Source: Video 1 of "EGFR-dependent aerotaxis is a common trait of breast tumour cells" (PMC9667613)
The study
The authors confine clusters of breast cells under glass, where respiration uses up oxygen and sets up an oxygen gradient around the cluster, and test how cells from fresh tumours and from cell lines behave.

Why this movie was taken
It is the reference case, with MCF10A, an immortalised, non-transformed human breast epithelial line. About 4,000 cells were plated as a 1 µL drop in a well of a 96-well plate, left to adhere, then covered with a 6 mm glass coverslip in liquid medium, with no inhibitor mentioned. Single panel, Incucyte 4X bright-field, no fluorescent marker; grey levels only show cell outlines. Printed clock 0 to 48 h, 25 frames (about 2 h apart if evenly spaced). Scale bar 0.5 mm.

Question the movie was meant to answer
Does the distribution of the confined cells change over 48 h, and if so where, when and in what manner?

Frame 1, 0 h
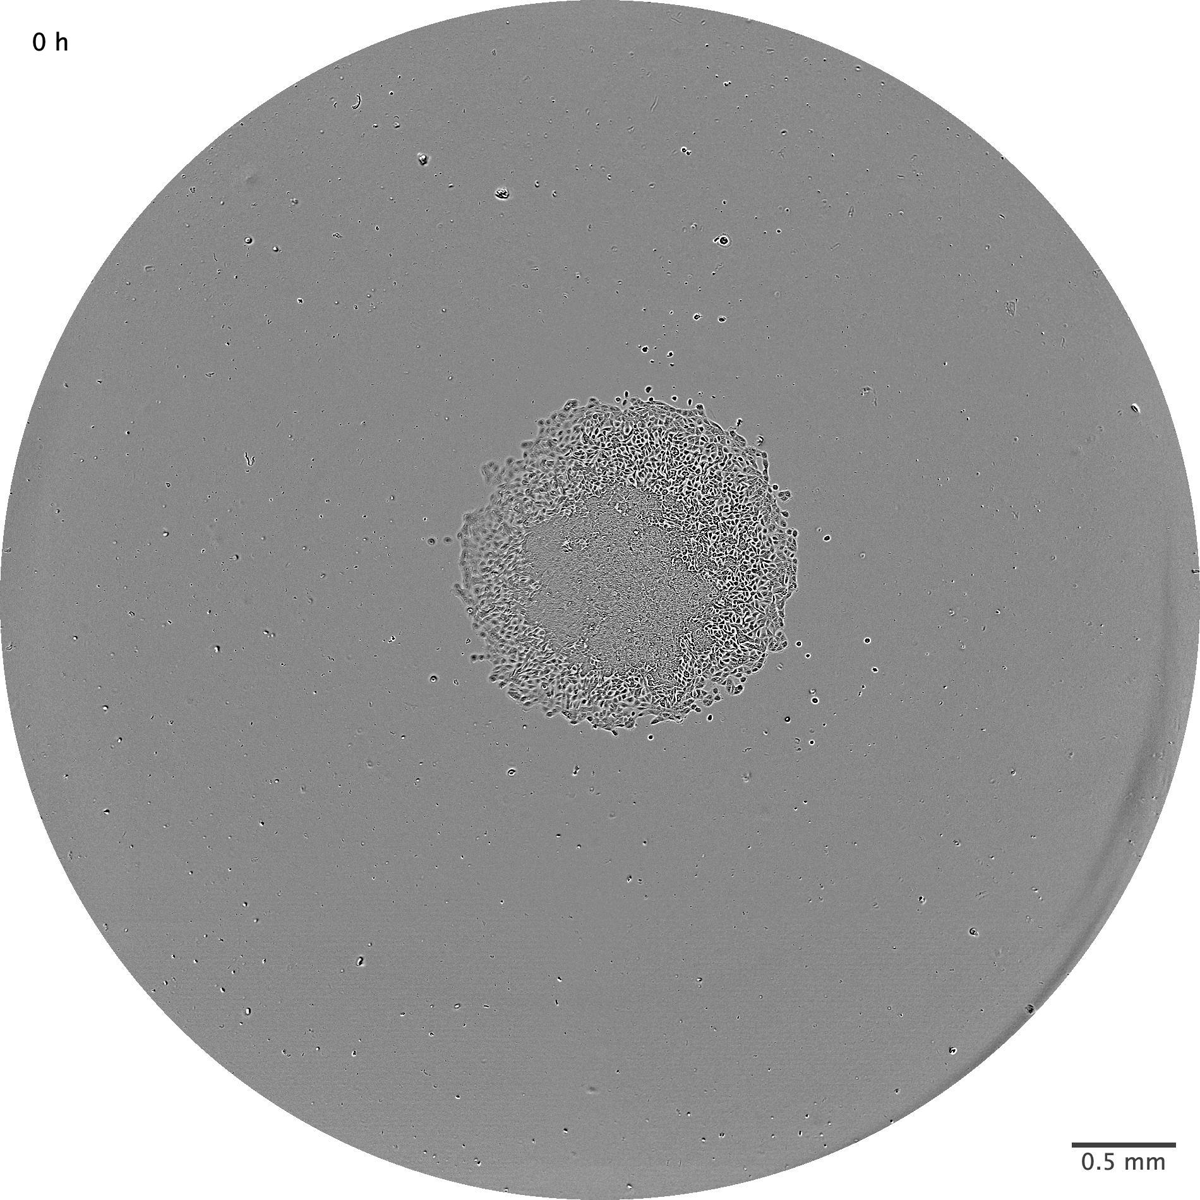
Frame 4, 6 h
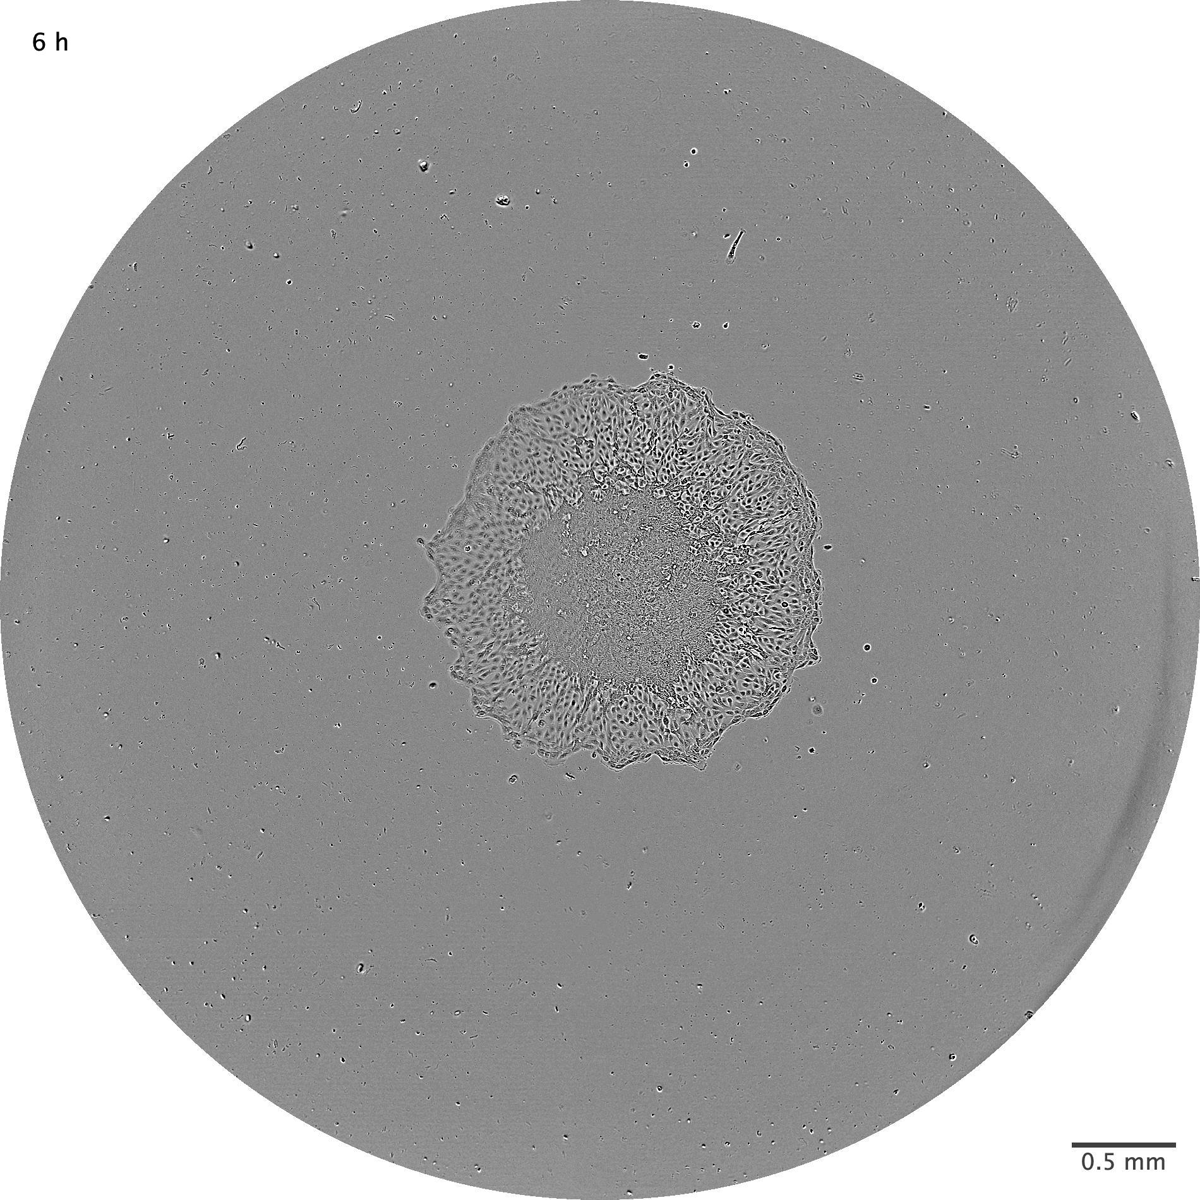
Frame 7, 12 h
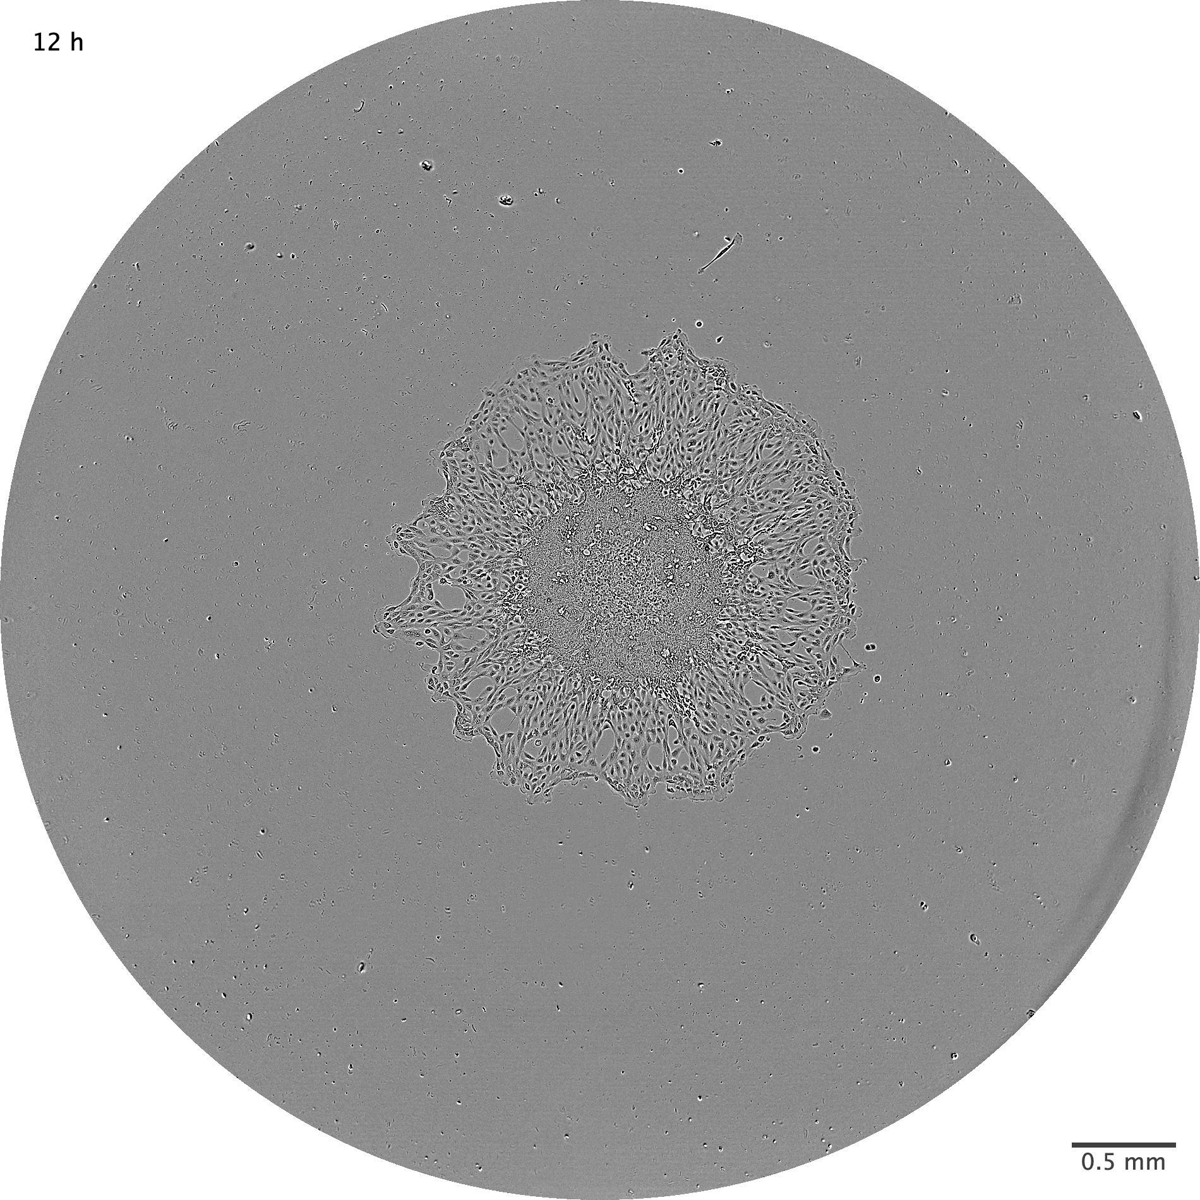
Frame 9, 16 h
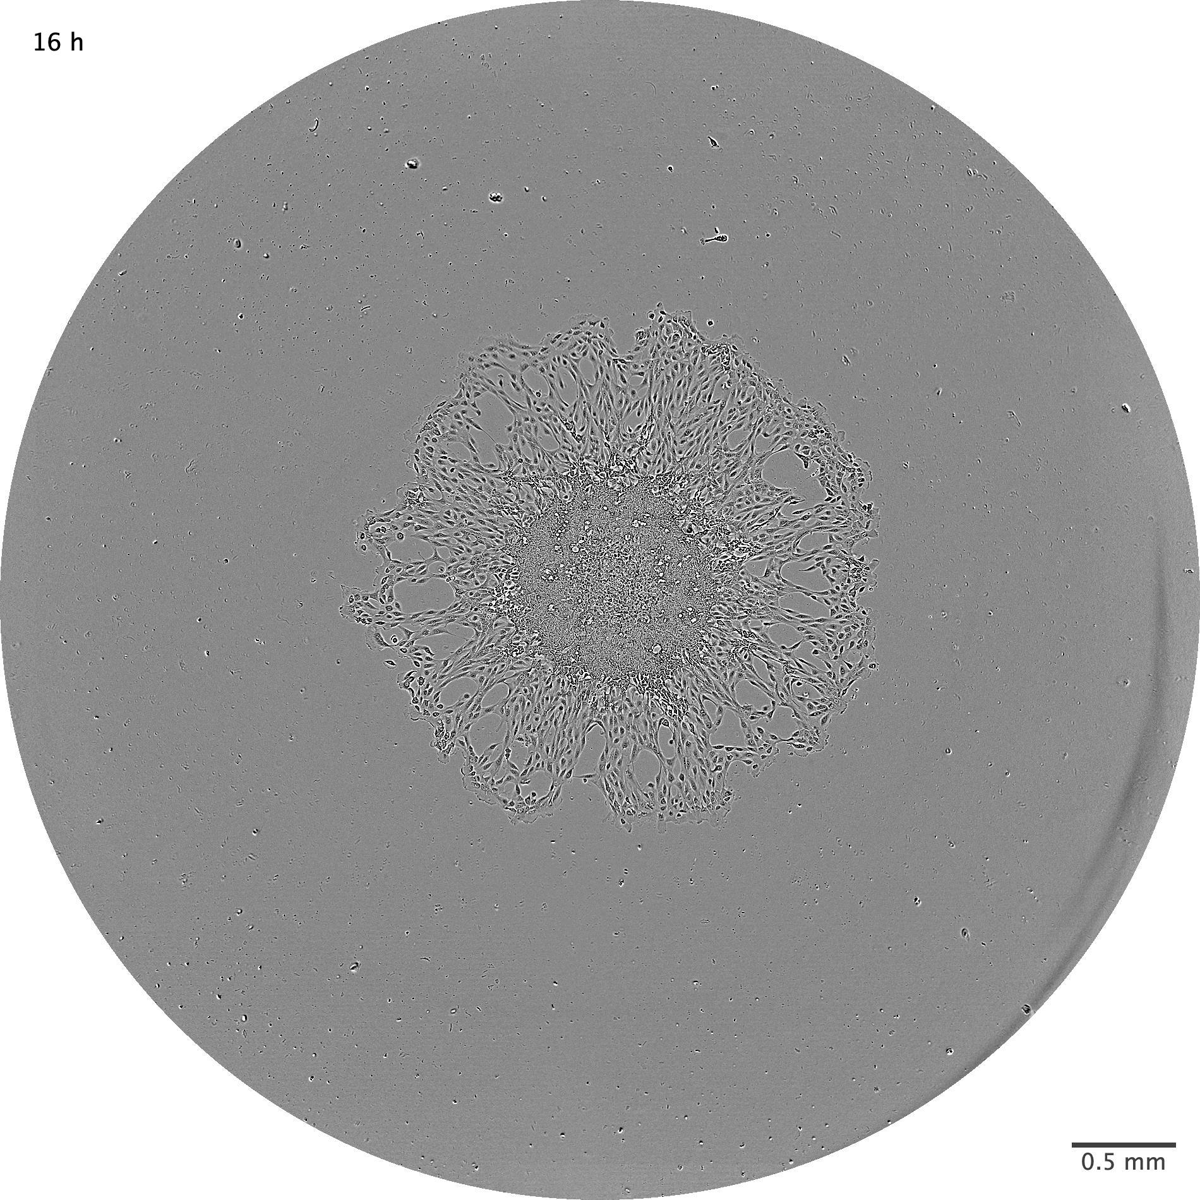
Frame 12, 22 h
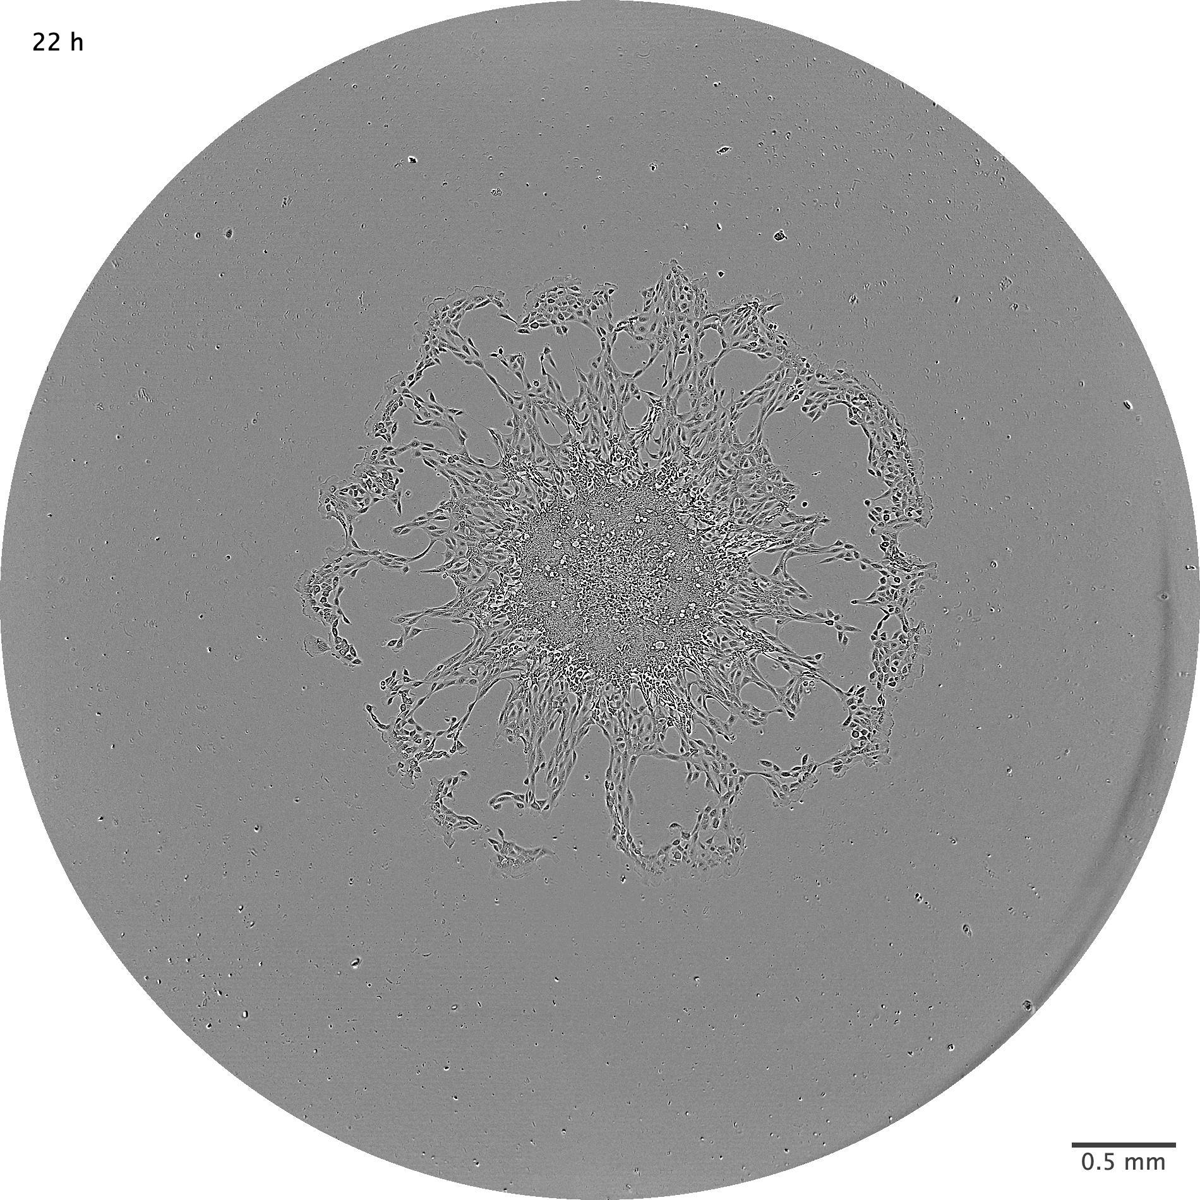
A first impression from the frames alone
An isolated cell ahead of the front turns and lingers for about a day until the ring arrives. Frames: a small object lies beyond the upper margin from 0 h. From about 6 h it looks like a spread, spindle-shaped cell. It changes orientation between frames (nearly horizontal at 10 h, oblique at 12 h) and stays in the same small neighbourhood. A similar spindle is still there at 20-24 h, after which the front reaches that place. It shows no sustained outward run, while the sheet behind it advances steadily. The notes treat the cells outside the island only as scattered particles, but this one works as an internal control. It sits on the same glass-covered substrate and in the same medium, and is nearer the rim. Inference: outward bias may exist only within or close to the consuming mass, as expected of a steep self-generated gradient at the cluster edge, or it may need inherited sheet polarity. Either would argue against a broad, field-wide cue strong enough to steer any cell. It is one cell, or two that cannot be told apart at 2 h sampling.

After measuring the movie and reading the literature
Lone cells ahead of the wave wander nowhere
While a sheet of breast cells under glass spreads steadily outward, apparently towards oxygen, one lone cell ahead of it (and probably a second) crawls actively but keeps turning back, staying in one small area for about a day.

Not tested first: no oxygen map exists for this well, the cell could not be followed after contact, and the count is one secure cell plus one probable, in one movie.

The object beyond the upper-right front is a crawling cell. It is round beside a speck for 4 h, then spreads into a spindle with a lamella, leaves the immobile speck and turns repeatedly until the sheet reaches it near 26 h. It is the only spread cell there until then, so I treat it as one cell; at 2 h sampling that is inference.

After drift correction, it covered at least 1,328 µm between 6 and 24 h and ended 59 µm from its start. Its mean radial step was +2 ± 42 µm. The front in that sector advanced from 976 to 1,525 µm, narrowing the gap from 666 to 161 µm. It lingers but is not slow: at least 1.2 µm/min. A second object about 0.4 mm further out behaved alike from about 12 h. Both ended nearer their starting points than shuffled steps predict (P = 0.013 and 0.028), though the first was picked because it lingered.

Against this reading: both lie slightly further out than at 0 h (+68 and +102 µm), and of two steps that began within 300 µm of the front, one was the cell's largest outward step (+232 µm) and the other was inward (-72 µm). A weak bias, or one that rises near the front, is not excluded.

The best explanation is ordinary. The paper places the gradient at the cluster edge, moving with the front, and reports random movement of isolated unconfined cells. Its Fig. 2 gives isolated MCF10A similar speed but far lower directionality. In Dictyostelium, bias was significant only in the ring and tens of microns around it. Self-confinement on footprints, known for isolated MDCK cells, could explain the turning back.

The reader's inference is partly supported: a strong cue steering every cell across the field is hard to reconcile with these tracks. They do not separate 'no steep gradient here' from 'a gradient that lone cells cannot read'.

Other movies add little: none of four gives a tracked, crawling lone cell. Lone objects in T5 and MCF10A-Cultrex hardly move; T7 is not testable; in T6-Cultrex a cell moves outward after the tips arrive, with ambiguous identity. In what I read, the paper does not analyse cells ahead of the front; its caption calls random only the late cells. What remains new is the comparison under the same glass. Sparse labelled cells at set distances with an oxygen film would decide it.

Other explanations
1. Self-confinement on the cell's own footprints, added to absence of a cue. About 25% as a contributor. FOR: net smaller than shuffled steps, RMS displacement not growing steadily (2 of 2 objects); known for isolated MDCK cells, including subdiffusion in 2D. AGAINST: two objects, one chosen because it lingered; footprints not visible.

2. Direction needs sheet contacts or inherited polarity, and the gradient does reach the lone cell. About 20%. FOR: no net outward run while the gap narrows. AGAINST: many late ring cells look single or in small groups, but contact history is unknown. Not separable without an oxygen map.

3. Weak outward bias hidden by noise, or rising near the front. About 20%. FOR: +68 and +102 µm net outward since 0 h, and the +232 µm step at gap 188 µm. AGAINST: mean radial steps near zero; the next steps were +16 and -72 µm.

4. Different cells in successive frames. About 10% for A, 30% for B.

5. Debris, drift or flow. Under 3%: lamella, shape changes, motion past static specks.

6. A non-MCF10A or unhealthy cell. About 5%; frames do not name the cells.

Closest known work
PMC9667613 (opened), the nearest: same cells and same contrast, isolated random against front directed; but its isolated cells are unconfined in separate wells. What is left as new: the comparison under the same coverslip, ahead of the front, in one secure and one probable cell.

PMC8378850 (opened by passages): Dictyostelium under a cover; bias significant only in the ring and tens of microns behind and in front. Same principle, many cells and oxygen maps; different organism.

PMC6208388 (opened by passages): isolated MCF10A at 5% confluence and confined clusters studied separately.

PMC4794234 (opened by passages): self-generated folate gradient; undirected cells behind the wave, not ahead.

PMC8257581 (opened by passages): isolated MDCK cells drawn back to their own footprints, subdiffusive in 2D; no oxygen gradient.

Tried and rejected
First registration script failed, replaced by cross-correlation. Drift from about frame 17 is unreliable, so late tracks were not quantified. Most objects outside the island are immobile debris. Cell A cannot be told from ring cells from frame 14, so a switch to outward running was not tested. Axis against radius shows no consistent orientation. My earlier wording that the cell is unresponsive down to 160-300 µm is withdrawn: it rests on two steps, one strongly outward. Objects in the other movies were judged by eye only.

